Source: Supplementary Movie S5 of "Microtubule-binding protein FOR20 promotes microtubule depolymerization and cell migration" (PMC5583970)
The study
The authors use purified proteins and cultured cells to ask whether FOR20 (FOP-related protein of 20 kDa) interacts with tubulin and microtubules, and whether it affects microtubule dynamics and cell migration.

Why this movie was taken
It is a cell-free assay imaged by TIRF microscopy, which detects fluorescence close to the cover glass. Microtubule seeds made from porcine brain tubulin, stabilised with GMPCPP and labelled with TAMRA, are held on the glass by anti-TAMRA antibody. Free tubulin (12 µM, about 10% labelled with Alexa 594) can add to the seeds. Seeds and newly added tubulin are both excited at 561 nm and both appear red, so colour does not separate them. Purified GFP-FOR20 (150 nM) is present; GFP should be the green channel. Single panel, 428 frames, about 2.5 s apart; the printed clock (min:s) runs from 00:00 to 17:47. Scale bar 5 µm. A companion movie uses GFP-EB1, a known plus-end-tracking protein.

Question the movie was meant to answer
Where is the GFP-FOR20 signal relative to the microtubules and their ends over time, and what do the microtubules do?

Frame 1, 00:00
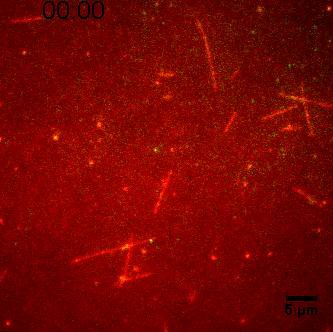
Microtubules are being rebuilt here from purified parts, so any behaviour comes from tubulin, FOR20 and the glass, without motors or other cellular regulators. The GMPCPP seeds barely hydrolyse their nucleotide and so resist disassembly, giving free αβ-tubulin stable ends to build on. If GTP is supplied, as is usual, dimers add at both ends, faster at the plus end, and hydrolysis behind the tip leaves a strained GDP lattice that shrinks when the protective GTP cap is lost. EB1 recognises the growing tip region; the test is whether FOR20 also follows ends, coats the lattice, or ignores microtubules, and whether growth and shrinkage occur in its presence.

At the start, seeds or short microtubules already lie on the glass, from about 1.5 to 12 µm long and in places crossing, within a haze probably from free labelled tubulin. The longest may already carry new polymer, which the shared label would hide. GFP signal runs faintly along the sides of many filaments, including the long upper one and the right-hand crossed group, with no extra brightness at their ends; this suggests weak lattice binding, although some may be bleed-through from the tubulin dyes. Brighter GFP specks lie mostly off filaments, with one at a filament tip. One frame reveals neither growth nor polarity, so plus ends cannot yet be assigned.

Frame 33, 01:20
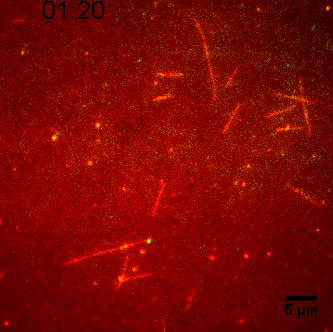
The microtubules are in dynamic instability, with assembly and collapse occurring side by side from one tubulin pool. Several short filaments and the long upper one each gain roughly 1–1.5 µm, mainly at one end, about 1 µm/min; that faster end is provisionally the plus end. The central filament lengthens slightly until about 00:57, then loses over 2 µm by 01:20, several times faster than it grew. The steep member of the lower crossed group and the top-left filament each shorten by about 3 µm, and the uppermost filament of the right-hand cluster begins to collapse at about 01:05. This fits loss of the GTP cap and peeling of GDP lattice, and confirms that some filaments already carried labile polymer at 00:00.

GFP-FOR20 forms no visible comet on growing ends. Averaged over this interval, GFP signal follows the whole length of the lattice and falls to background beside it, which favours weak, even binding with some possible dye bleed-through. Its brightest spot stays at the tip of the long lower filament while the opposite end extends, so it is not tracking growth; it may be minus-end bound, or an aggregate on the glass.

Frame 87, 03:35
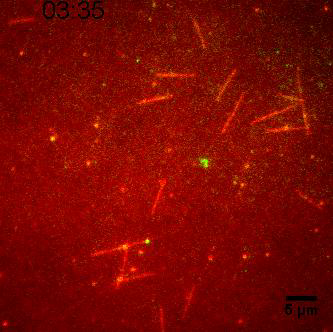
The upper long microtubule undergoes a full catastrophe, so FOR20 at this dose does not prevent collapse. Its lower end adds nearly 2 µm by 02:27, then about 9 µm is lost by 03:12, at first at 10 µm/min or more. Loss then slows, leaving about 5 µm, possibly because peeling of GDP lattice has met the GMPCPP seed. The long lower microtubule loses about 5 µm from its extending end, nearly all after 03:07, following a smaller loss and regrowth near 01:40.

Collapse is reversible: in the right-hand cluster, the uppermost filament loses about 4 µm more by 01:40, then regains about half, either by rescue or by restarting from its seed. Most short neighbours meanwhile keep adding about 1 µm/min, mainly at one end, so tubulin is not limiting.

GFP-FOR20 is concentrated on neither growing nor shrinking tips. Its faint lattice signal lengthens with new polymer and is lost where polymer peels away, as expected for a protein (or bleed-through) tied to the lattice itself. Its persistent spot stays at the lower filament's stable end, while brighter clumps appear briefly away from microtubules, probably as drifting aggregates.

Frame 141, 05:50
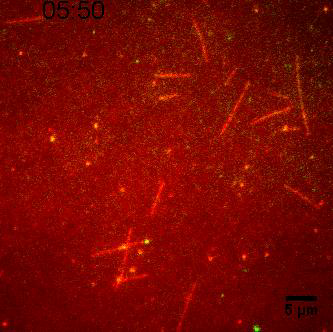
Dynamic instability is now desynchronised across the field: each microtubule switches phase independently in the same tubulin pool. The short filament beside the upper curved one reaches about 6.5 µm by 04:15, loses 4–5 µm by 04:48 (near 8–10 µm/min), bottoms out near 2 µm, then regrows over 1 µm, probably from its seed. The filament below the upper-centre horizontal one loses almost 5 µm from one end by 05:10 and then restarts. The horizontal filament adds about 2 µm by 05:35, then drops about 2.5 µm by 05:50, as expected when a GTP cap is lost. In the right-hand cluster, the lowest filament loses about 3.5 µm by 04:48, and the uppermost regrows past the vertical one, then loses about 4 µm by 05:47, back to where it stopped at 01:40.

The long lower filament shrinks further until 03:57, then recovers to its 03:35 length. The steep filament crossing it gains about 3 µm and passes the crossing without visible hindrance. Several others add about 2 µm, near 1 µm/min, so collapses reflect individual caps rather than tubulin depletion.

GFP-FOR20 marks none of these transitions. Its spot stays at the lower filament's stable end through shrinkage and regrowth at the other, and bright clumps still come and go off the microtubules.

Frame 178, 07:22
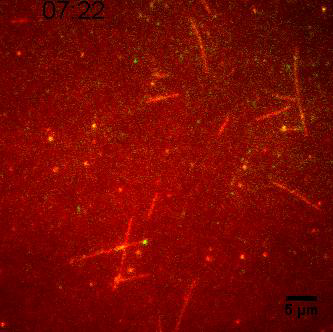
Uncapped lattice now peels from several microtubules while others keep polymerising. The long filament right of upper centre stays near 9–10 µm until about 06:45, then its upper end loses nearly 7 µm by 07:22, averaging about 11 µm/min and fastest at first, as expected if depolymerisation runs through GDP lattice. The upper-centre horizontal filament falls from about 6 to below 2 µm by 06:20, then slowly regrows, and the oblique cluster filament loses about 4.5 µm by 06:12. The central filament also collapses, to about 1 µm beyond where its two earlier losses stopped, then partly recovers; those earlier reversals were therefore probably rescues within labile lattice rather than stops at the seed.

The long lower filament gains about 2.5 µm at its free end (roughly 1.5 µm/min), reaching a fixed tubulin speck, and several others add about 2 µm, so assembly remains robust. One short filament nearly vanishes, so it had little stable seed or left the evanescent field.

GFP-FOR20 still marks none of these ends. Its persistent spot holds at the lower filament's stable end; another appears near the central filament's recovering tip, but sits beside it and is gone by 07:22, favouring transient adsorption over tip binding. Without a FOR20-free comparison, the movie cannot say whether it alters the shrinkage rate.

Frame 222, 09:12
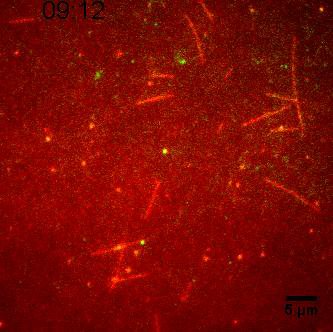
Cap loss now sends several microtubules into catastrophe at different moments, and each leaves a remnant that can regrow. The lower-right filament loses at least 5 µm from its lower end by 08:00, leaving about 3 µm. The steep filament peels back about 4 µm shortly after 08:10, to about the crossing. After 08:50 the long lower filament's free end loses about 4 µm, and the curved upper filament about 3 µm, both near 10 µm/min.

The filament right of upper centre completes the collapse begun at 06:45: it shrinks to a faint trace by 08:00, then regrows from the same site to nearly 2 µm, so probably only a tiny seed survived. The oblique filament in the cluster and the central one each gain about 2 µm, so tubulin still supports assembly.

GFP-FOR20 concentrates at none of these ends: its faint lattice signal disappears with the lost polymer, and its bright spot stays at the lower filament's stable end. In the cluster, a filament grows about 1.5 µm past a spot with some GFP signal, which stays behind. Within about ten seconds near 08:40 a bright GFP spot appears on an immobile tubulin speck off any filament, consistent with an aggregate landing on material already stuck to the glass.

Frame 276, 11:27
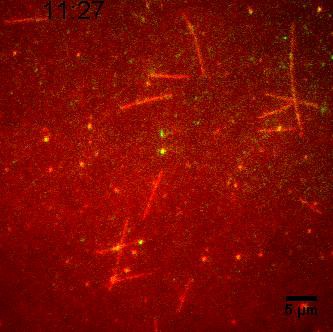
Assembly dominates across most of the field, interrupted by catastrophes in individual microtubules. The upper-centre filament, its left neighbour, the central filament and several others gain about 2–3 µm, mostly at the previously faster ends, near 1 µm/min. In the right-hand cluster one filament grows roughly 3 µm beyond the vertical microtubule, and the steep lower filament regrows past its crossing, so contact with another lattice does not stop polymerisation. The curved upper filament restarts more than 2 µm beyond the place where its 03:12 collapse ended, so this was a rescue within labile lattice; the long lower one stops where it did at 03:57, probably its seed edge.

The filament below the cluster loses nearly 8 µm from its upper end between 09:50 and 10:42, near 9 µm/min. The oblique filament grows until 10:42, then loses nearly 5 µm by 11:12, stopping where it stopped at 06:12. Two short filaments grow to about 3 µm and vanish, one leaving only a faint trace.

GFP-FOR20 still tracks no end. The cluster's spot stays put as its filament grows another 2 µm past it, and the bright off-filament spot remains immobile, supporting attachment to the glass. Faint GFP signal still runs evenly along old and newly grown lattice.

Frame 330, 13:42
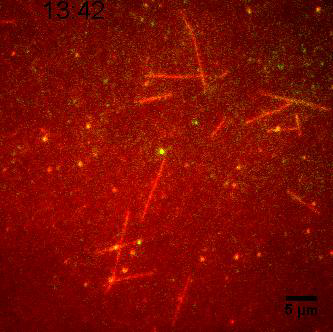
The longest microtubule, the vertical one in the right-hand cluster, now goes through a large catastrophe. Its upper end recedes about 2 µm by 12:12, then about 11 µm by 12:57, at roughly 15 µm/min. Loss then slows, leaving about 4 µm, probably mostly GMPCPP seed. The collapse runs through the crossings while both crossing filaments keep growing about 2 µm, so cap loss is confined to one lattice. The left neighbour of the upper-centre filament loses nearly 4 µm after 13:20, and the top-left filament about 5 µm.

Elsewhere assembly continues near 1 µm/min: the upper-centre, curved, central and lower-right filaments each add about 2 µm. A filament reduced to a trace regrows to about 3 µm, probably from a surviving seed.

GFP-FOR20 concentrates at no collapsing or growing end; along the vertical microtubule its faint signal vanishes as the lattice peels. The cluster's lowest filament shrinks to its fixed spot by 11:55, then regrows past it. Its collapses at 04:48 and 06:27 ended at the same place, which favours a seed edge there, although a block at the spot is possible. The central filament merely grows toward a spot already on the glass.

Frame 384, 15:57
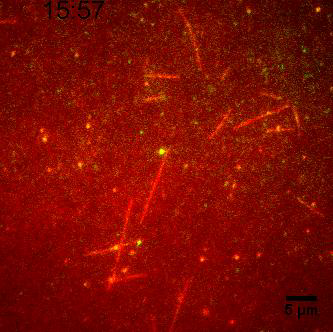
Four microtubules collapse in succession while their neighbours keep polymerising. The curved upper filament loses about 5 µm from its lower end, mostly between 14:05 and 14:30, then regains about 1.5 µm. The uppermost cluster filament loses about 8 µm between 14:27 and 15:12, near 10 µm/min, stopping at 3–4 µm where it also stopped at 01:40 and 05:47, probably its seed. The upper-centre filament extends slightly, then drops over 5 µm after 15:35, near 13 µm/min. Its shorter neighbour below falls to about 2 µm by 14:27, then partly regrows. These rates match earlier collapses, so shrinkage has not slowed with time in FOR20.

The short oblique filament, the long lower one and its steep partner each add about 2 µm, and the vertical remnant has restarted at its upper end.

GFP-FOR20 still follows no tip. The central filament grows up beside the bright spot it was approaching, and the spot neither moves nor spreads along it, strengthening the case for a glass-bound aggregate. Another large clump appears off the filaments at 14:27 and is gone by 14:50.

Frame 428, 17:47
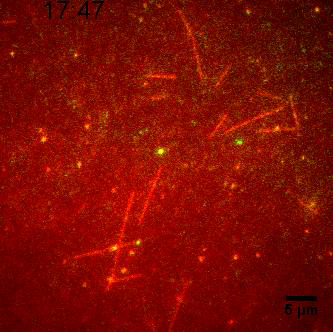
Dynamic instability persists to the end of the movie. The central microtubule, which had grown up beside the bright GFP-FOR20 spot, goes into catastrophe between 16:50 and 17:10. Its upper end drops about 3 µm, near 10 µm/min, while the spot stays where it was. The spot therefore neither holds the tip nor follows it, and is most likely an aggregate stuck to the glass. Shrinkage stops almost 4 µm beyond the sites of this filament's early reversals, so it was rescued in labile lattice; the upper-centre filament likewise restarts almost 3 µm beyond its 06:20 stop.

The oblique filament near the cluster loses about 2 µm by 16:35, then partly regrows. Elsewhere assembly continues: the vertical remnant, the lowest cluster filament, the curved filament and its small regrown neighbour each add about 1.5–2 µm, so tubulin still supports growth after nearly 18 minutes.

New GFP clumps land off the filaments, and a diffuse one hides the far-right microtubule. Across the movie GFP-FOR20 shows no EB1-like tip enrichment and does not prevent catastrophe. Its signal runs faintly and evenly along the lattice, comes and goes with the polymer, and so probably reports weak lattice binding, with dye bleed-through the main alternative. Altered rates cannot be judged from this movie alone.

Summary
Free tubulin adds to GMPCPP-stabilised seeds, which resist disassembly. New lattice is protected by its GTP cap; once that is lost, GDP lattice peels away. Growth and collapse occurred side by side throughout, consistent with this known mechanism, although the movie shows neither nucleotide state nor seed boundaries.

Most filaments grew near 1 µm/min, mainly at one end, and most collapses ran at about 8–13 µm/min. The upper long filament lost about 9 µm by 03:12, the filament right of upper centre nearly 7 µm by 07:22, the vertical one about 11 µm between 12:12 and 12:57, and the uppermost cluster filament about 8 µm by 15:12. Several filaments stopped at the same site on every collapse, probably a seed edge; others, such as the curved and central ones, sometimes reversed 2–4 µm beyond an earlier stop, as expected for rescue in labile lattice. Phases were unsynchronised, so a shared tubulin shortage did not drive collapse. The steep lower filament approached its greatest length by 17:47, showing that assembly remained possible. GFP-FOR20 signal lay faintly and evenly along the lattice, with brighter fixed spots and transient clumps.

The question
GFP-FOR20 does not concentrate at growing or shrinking ends. Its signal rises to a plateau at the growing tip and stays level behind it, whereas in the companion movie GFP-EB1 also coats the lattice but can brighten at a growing end; EB1 is known to do both in a similar assay (PMC2761489). Along the lattice, GFP signal extends with new polymer and falls to background where polymer is lost, on nearly every well-lit filament. This probably reports weak lattice binding. Some could be bleed-through from the tubulin dyes, but its ratio to the tubulin signal varies about threefold across the field, and the companion movie without GFP-FOR20 shows almost none on its filaments, although its display settings differ. Fixed spots are a separate matter: the one at the lower filament's stable end and the bright central one (from 08:45) ignore growth and collapse beside them.

Microtubules stay dynamic here, so 150 nM GFP-FOR20 does not stop assembly or catastrophe. This movie cannot show whether it changes rates. In companion movies with separately coloured seeds, 1 µM unlabelled FOR20 leaves far less new polymer than no FOR20, which points to an inhibitory effect at higher dose.

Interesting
First, even lattice binding would let FOR20 act on microtubules without tracking tips (fairly likely). A later study from related authors describes it as a microtubule-associated protein involved in depolymerisation (PMC10576744). A caution is that 1 µM GFP-FOR20 gives no filament signal above its stronger haze in its companion movie. Separate channels, a GFP-only control and single-molecule dwell times would test it.

Second, the persistent spot at the lower filament's stable end could be minus-end-bound FOR20, relevant to a centrosomal protein, or an aggregate that happens to lie there. I favour the aggregate, since many immobile tubulin specks away from filaments carry similar GFP signal, and the central spot formed abruptly on such a speck. Polarity-marked seeds, and counts of spots at each end, would decide.

Third, growth and collapse both pass through filament crossings without visible hindrance, and short filaments vanish and restart at the same sites. Crossings are therefore not strong barriers here (fairly sure), and tiny seeds probably survive. Seeds in a distinct dye would locate seed boundaries and separate true rescue from regrowth off a seed.

